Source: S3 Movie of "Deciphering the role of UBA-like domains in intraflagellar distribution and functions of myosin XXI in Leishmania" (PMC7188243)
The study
The authors express GFP-tagged versions of myosin XXI (Myo21), full length or lacking one or both of the two UBA-like domains in its tail, in cultured Leishmania donovani promastigotes (the flagellated, swimming insect-stage form). The cells still have their own Myo21. The authors then examine protein location, cell shape, flagellum length, motility, vesicle transport and cell division.

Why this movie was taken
It belongs to the motility tests of cells expressing a Myo21 lacking a single UBA-like domain. The file has no descriptive caption; from the order in the text it is most likely Myo21ΔUBA1-GFP (first UBA-like domain removed), with S4 Movie being Myo21ΔUBA2-GFP. It is a single greyscale field of live cells in which no fluorescent marker is displayed. The methods describe 30 s time-lapse movies with a 40X objective for path tracking, and 100 frames per second videos at 40X for swimming analysis; which of these this file is, and its playback speed, are not stated. No clock or scale bar is visible in the frames provided.

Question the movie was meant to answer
How do promastigotes expressing this Myo21 version swim, and how fast, compared with cells expressing full-length Myo21-GFP?

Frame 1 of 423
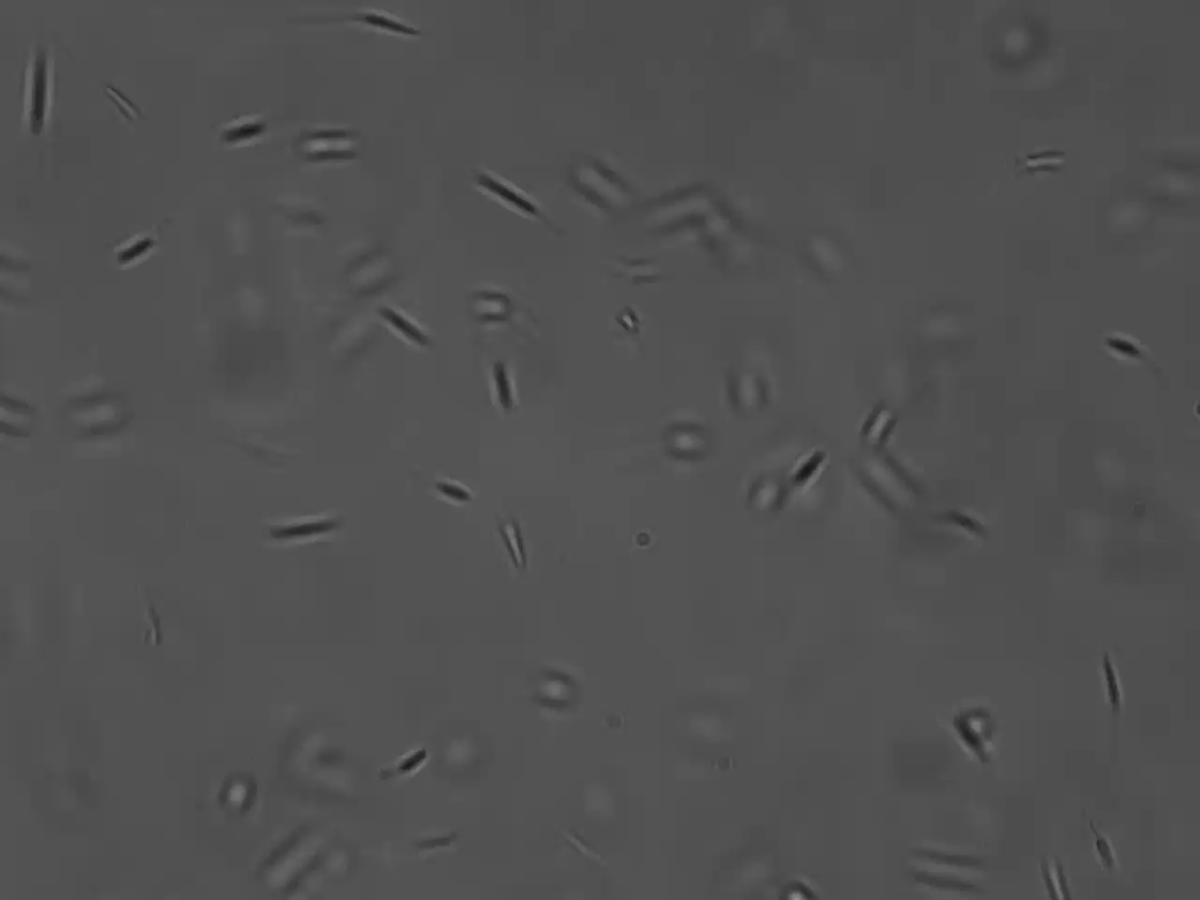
These are Leishmania donovani promastigotes suspended in medium, each a slender cell kept rigid by a corset of subpellicular microtubules and driven by one flagellum from its anterior pocket. In Leishmania, dynein-powered bends along the axoneme normally start at the tip and run toward the base, so the flagellum pulls the body forward; an asymmetric base-to-tip beat instead rotates the cell (PMC7595685). Myosin XXI, an actin-based motor concentrated at the flagellar base and also present in the cytoplasm, does not power that beat. Halving its level, however, left flagella short, without a paraflagellar rod and immotile (PMC7581878), so altered swimming would probably reflect how the flagellum is built or supplied. Here the cells, most likely expressing Myo21ΔUBA1-GFP, still have their own Myo21, so a defect could come from the truncated copy interfering with the normal one, or simply from extra motor protein.

At this moment the population is dispersed, with bodies pointing in all directions and lying at many depths, since only some are in focus. Bodies range from long and thin to short and stubby, partly because some are tilted. A few show a fine flagellum extending from one end, but most flagella are too thin to resolve here. One frame cannot tell swimmers from drifting cells; displacement over the coming frames will.

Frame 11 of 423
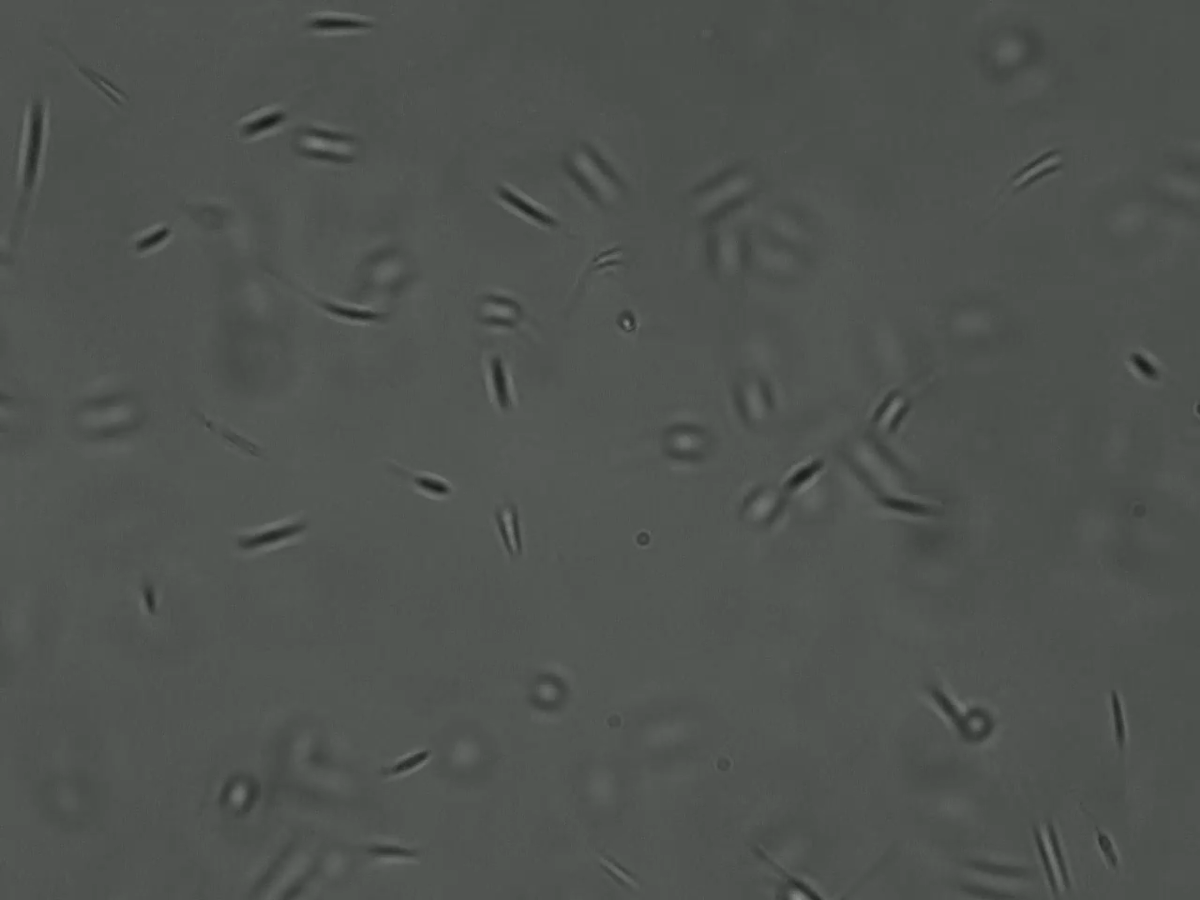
Many of these cells are truly swimming, and those with a visible flagellum mostly travel flagellum-first. The long cell near the left edge has advanced by more than half a body length toward its flagellum, and several smaller cells made shorter moves the same way. Neighbours move on different headings, and a short cell at the lower left stays where it was, so shared flow or stage drift cannot explain these displacements. Flagellum-first travel fits the tip-to-base beat, in which dynein-driven bends pull the body, although individual waves are not resolved here.

Progress is uneven. Some bodies barely shifted or only turned slightly, while a few swimmers changed heading. Little displacement does not prove a stopped axoneme: the flagellum may be beating ineffectively, base-to-tip beats may be turning the cell, or the cell may be moving in depth. Expression of the truncated Myo21 therefore has not abolished propulsion. Whether it slows swimming needs a calibrated frame interval and full-length Myo21-GFP cells for comparison.

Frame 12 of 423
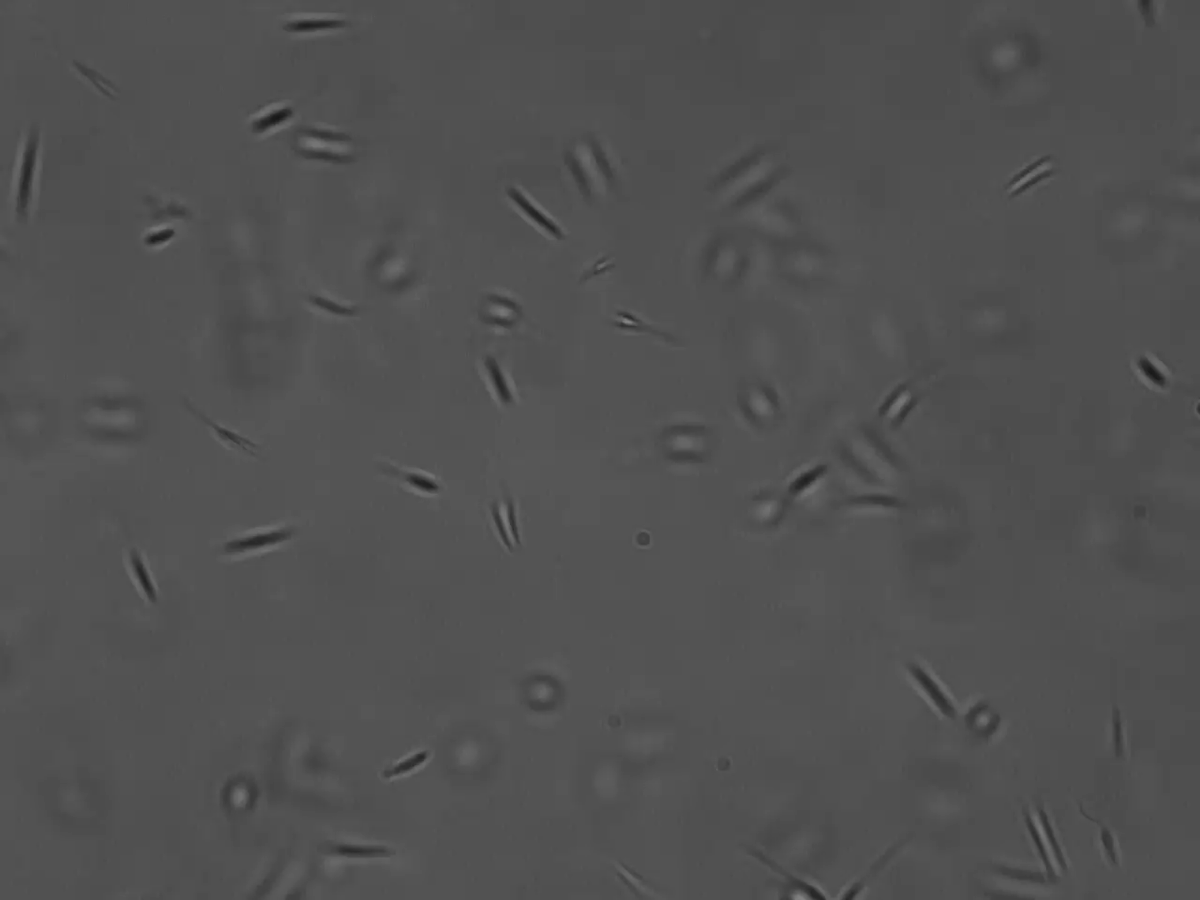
The swimmers keep pulling themselves forward and also rolling and tilting through the depth of the medium. Near the centre, a compact round profile gives way to a promastigote with a body and flagellum in view, most likely a cell seen end-on that swung into the focal plane. At the left, a short profile likewise lengthens and shows its flagellum. Such turns could come from asymmetric or base-to-tip beats, though no waveform is resolved. Some stubby outlines are therefore a matter of orientation, not an effect of the construct on shape.

The long cell at the left and the curved cell right of it again advance flagellum-first, and one elongated cell separates from the round profile it had overlapped. Other cells barely move, so no common drift carries them. The fastest shift nearly half a body length in this single step. L. mexicana promastigotes average roughly 18 to 30 µm/s (PMC8238501), so this is far too much for 10 ms. The two images are therefore not consecutive ones at 100 frames per second, and frame number alone cannot yield speed.

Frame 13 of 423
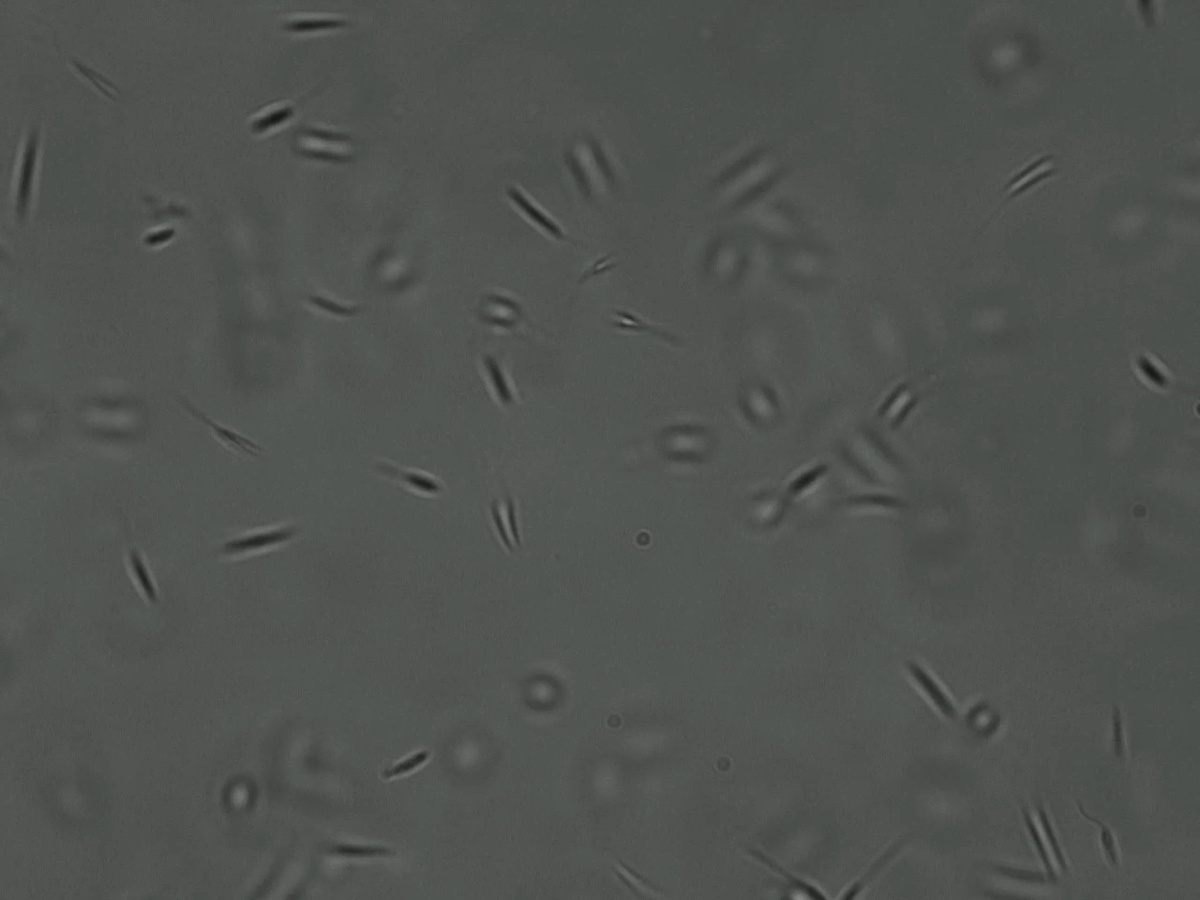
The promastigotes show no measurable swimming in this step. Even the long cell at the left and the curved cell beside it, which had just advanced almost half a body length, keep their positions and headings. Independent swimmers would not all pause together, and at low Reynolds number each would stop only if its own beat stopped, so this is the same image held on screen. Frame count is therefore not a measure of elapsed time in this file, and the large jump just before gives no swimming speed.

Fine flagella are clearer because the image is less compressed, not because they have grown. The cell at the upper left carries a flagellum nearly as long as its body, and one near the lower right holds a bent flagellum. Cells expressing the truncated Myo21 can therefore carry substantial flagella, though a single pose cannot show the direction of wave travel.

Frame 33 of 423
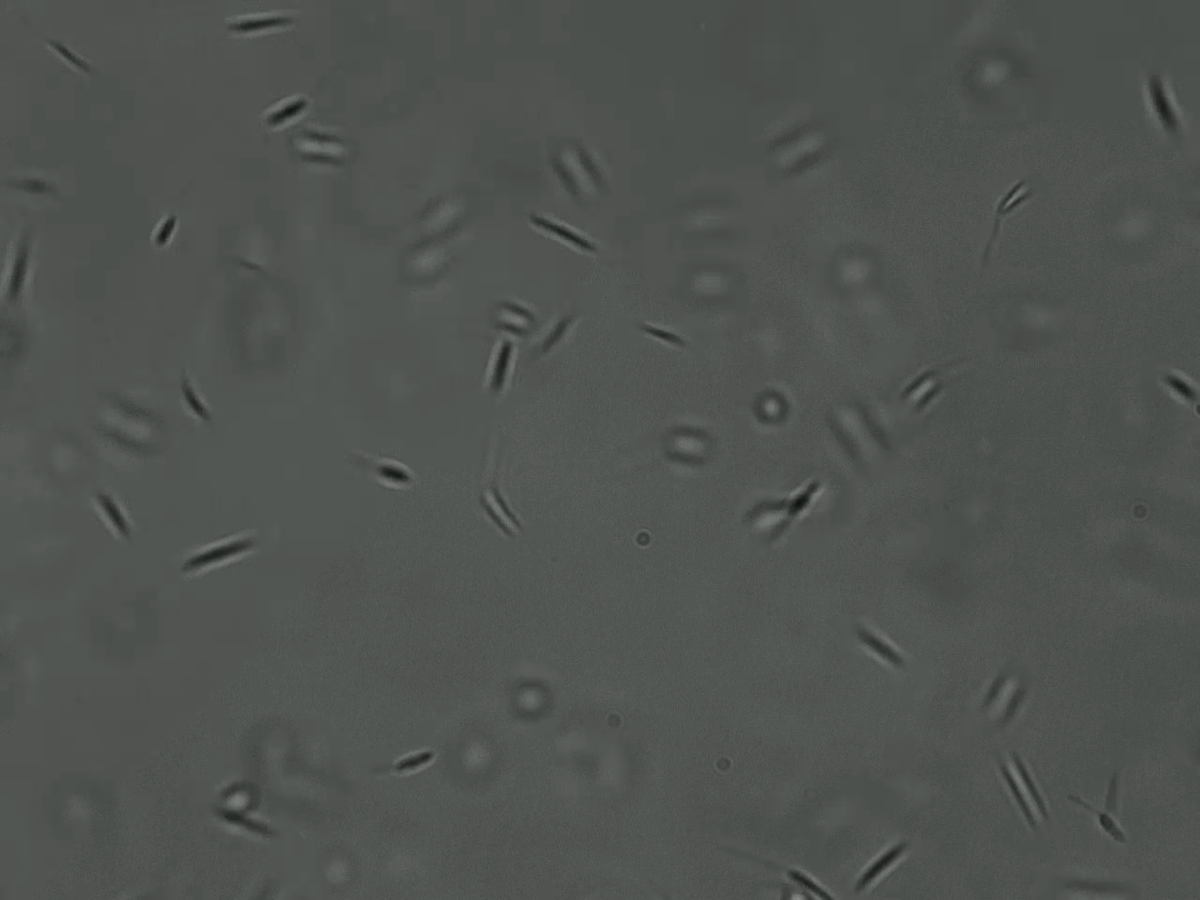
The promastigotes keep swimming at very different rates, as expected when each cell depends on its own flagellar beat. Left of centre, two slender cells with visible flagella pull forward about one body length, flagellum leading, while the stockier flagellated cell between them and the centre creeps a fraction of its length. The short cell at the lower left again keeps its place, so these differences reflect propulsion, not flow. Another cell on the left thins into a faint streak, most likely swimming out of focus.

Other cells mainly turn: the short cell at the upper left swings from nearly level to steep, and a cell near the centre pivots almost in place. Asymmetric or base-to-tip beating could do this, but passive rotation is also possible.

All cells move only when a new image appears, twice in quick succession midway and once at the end, which again shows that the stillness between belongs to held images. Propulsion persists with the truncated Myo21, but slowing relative to full-length controls remains untested.

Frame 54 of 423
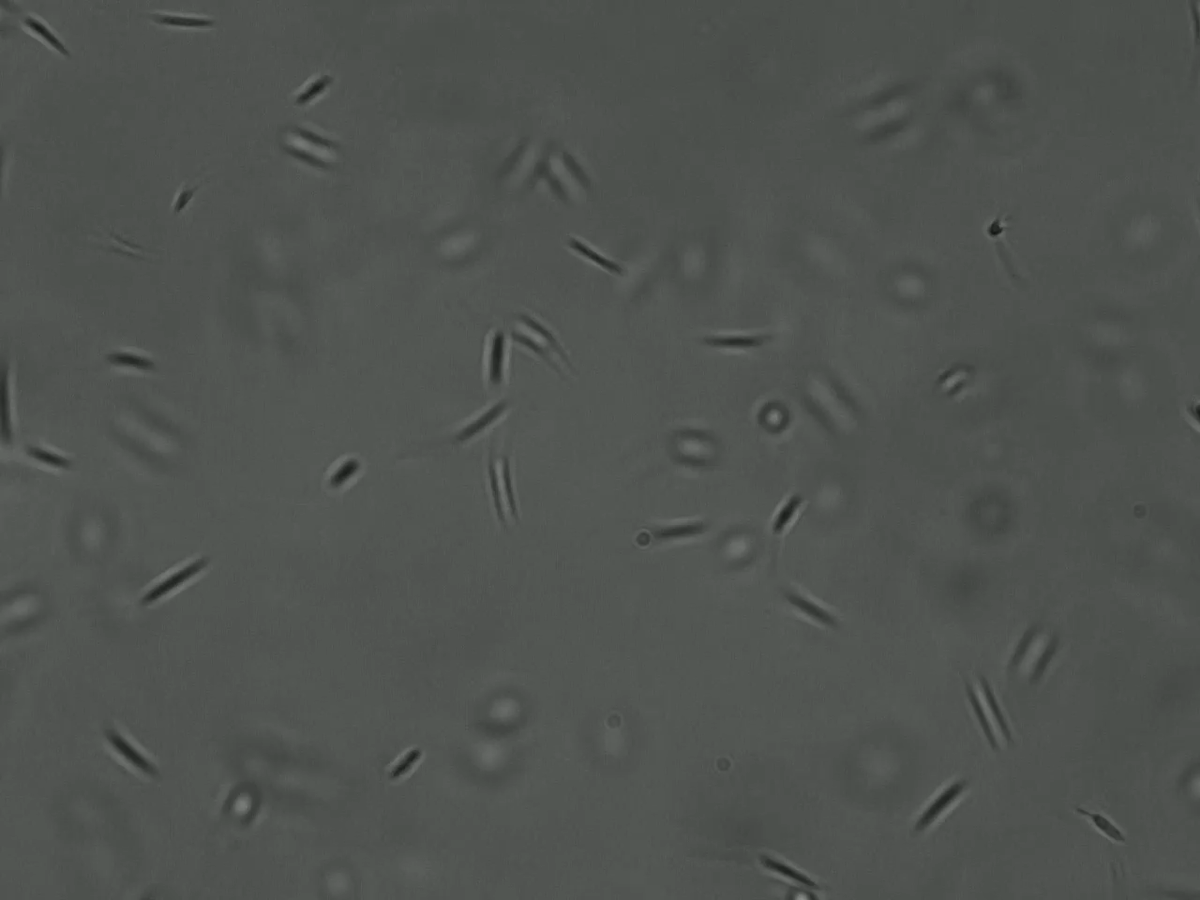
The promastigotes now show steering combined with propulsion. Left of centre, two slender cells each travel more than a body length while their bodies swing from steep to nearly level, tracing curved paths. The long cell below them covers less than a body length on an almost straight course, led by a flagellum glimpsed partway through. An asymmetric tip-to-base beat could bend a path without stopping forward pull. The stockier cell that had been creeping moves by more than its own foreshortened length, toward the side where its flagellum had pointed, while its body swings from one slope to the opposite one; thrust and turning are combined here too, though its waveform is not resolved.

Near the centre, one cell travels about two body lengths with its long flagellum ahead, while a neighbour stays almost in place. The crossed pair right of centre also separates, most likely independent cells passing at different depths rather than daughters dividing. Cells most likely expressing Myo21ΔUBA1-GFP therefore retain both sustained thrust and turning, though their motility is uneven; whether that unevenness differs from full-length controls cannot be judged here.

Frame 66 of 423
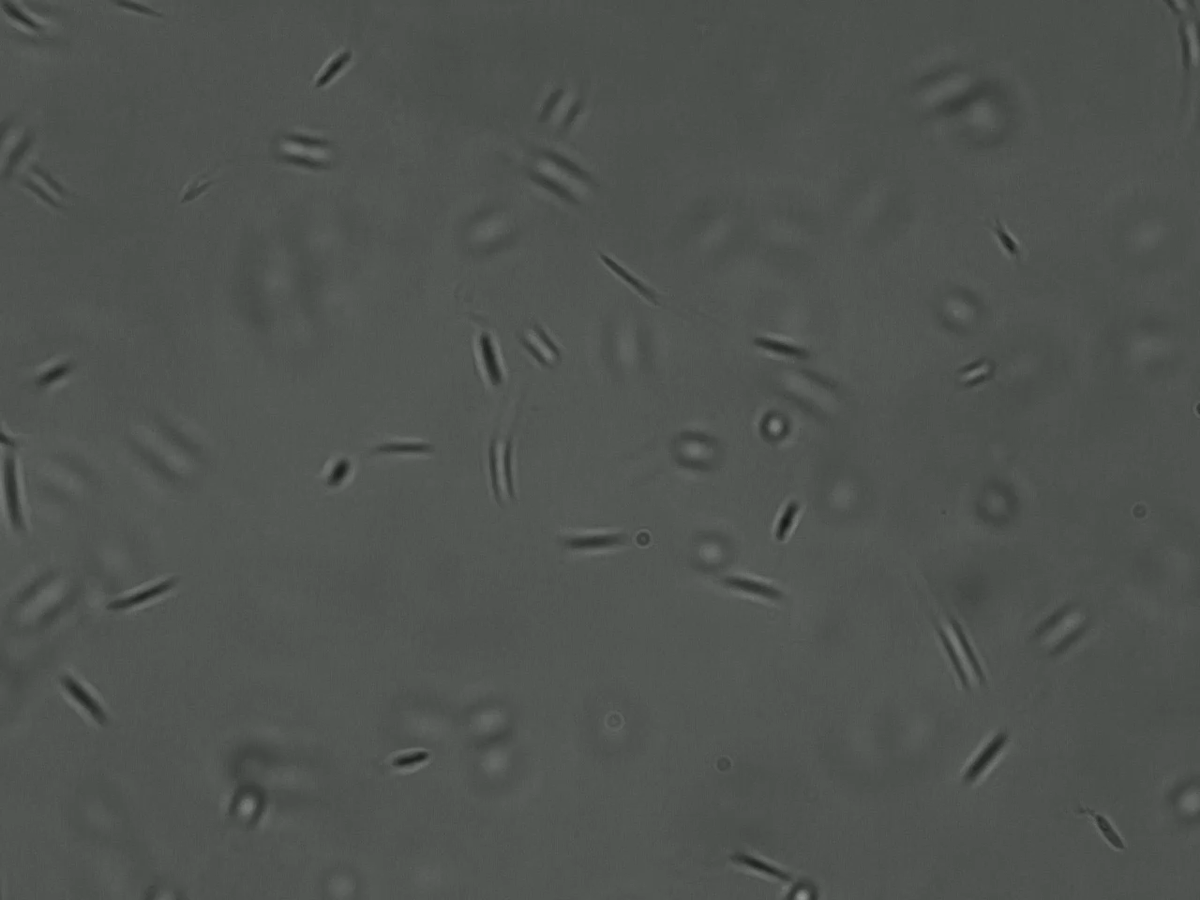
Thrust from individual flagella carries the promastigotes forward again, in two closely spaced image changes after a held image. Left of centre, the cell with the long leading flagellum pulls itself more than a body length and swings level. Another, above centre, advances toward its long, nearly straight flagellum. Right of centre, one cell swims more than a body length one way while another above it moves almost the opposite way, which is hard to explain by flow.

Other cells gain little ground. The stocky cell at the left pivots nearly in place, and the lower-right cell barely advances although its flagellum changes shape. That fits an active but ineffective beat, or perhaps tethering to the glass.

The paired parallel profiles near the lower right advance together with constant spacing, most likely as one defocused swimmer rather than a dividing pair. Such doublets should not be counted as a division defect. Motility remains heterogeneous, with no visible population-wide decline.

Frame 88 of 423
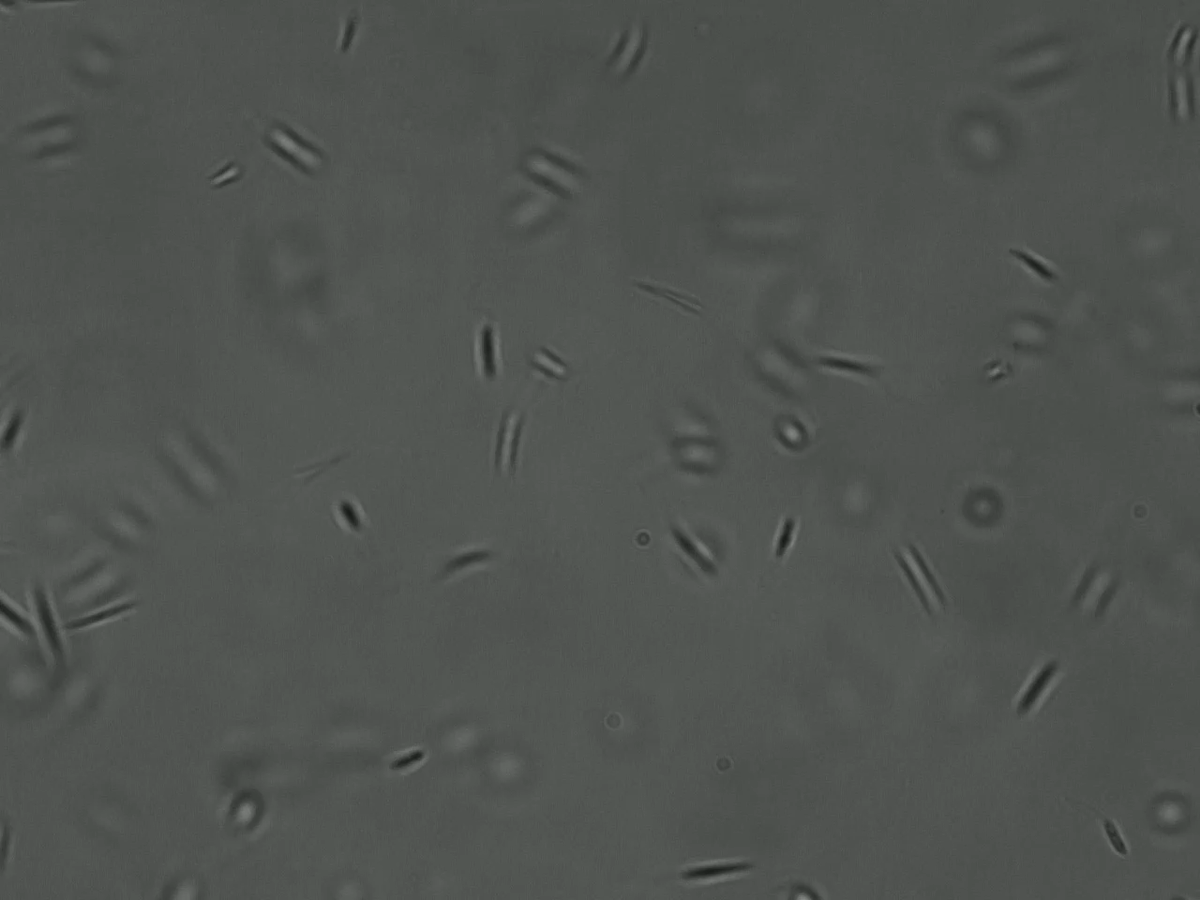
Sustained flagellar pulling keeps the swimming promastigotes on persistent paths. The cell right of centre that had just gained more than a body length covers about two more on the same heading, making similar gains in each half of the interval. Two others right of centre advance about one body length in opposite directions, each toward its visible flagellum, so neither shared flow nor drift can move them. This fits tip-to-base beating, though the waves remain unresolved.

A stocky cell left of centre swings to a new heading and moves off by more than its foreshortened length, so reorientation does not preclude thrust. Three cells meet at the left edge after separate approaches: a chance encounter, not division. Two slender cells near the centre change from single to paired outlines as they swim on, strengthening the defocus explanation for doublets.

The short cell at the lower left of centre and the lower-right cell still gain almost nothing; weak beating or tethering remain possible. Cells most likely expressing Myo21ΔUBA1-GFP thus can sustain directed swimming, but relative speed is still unknown.

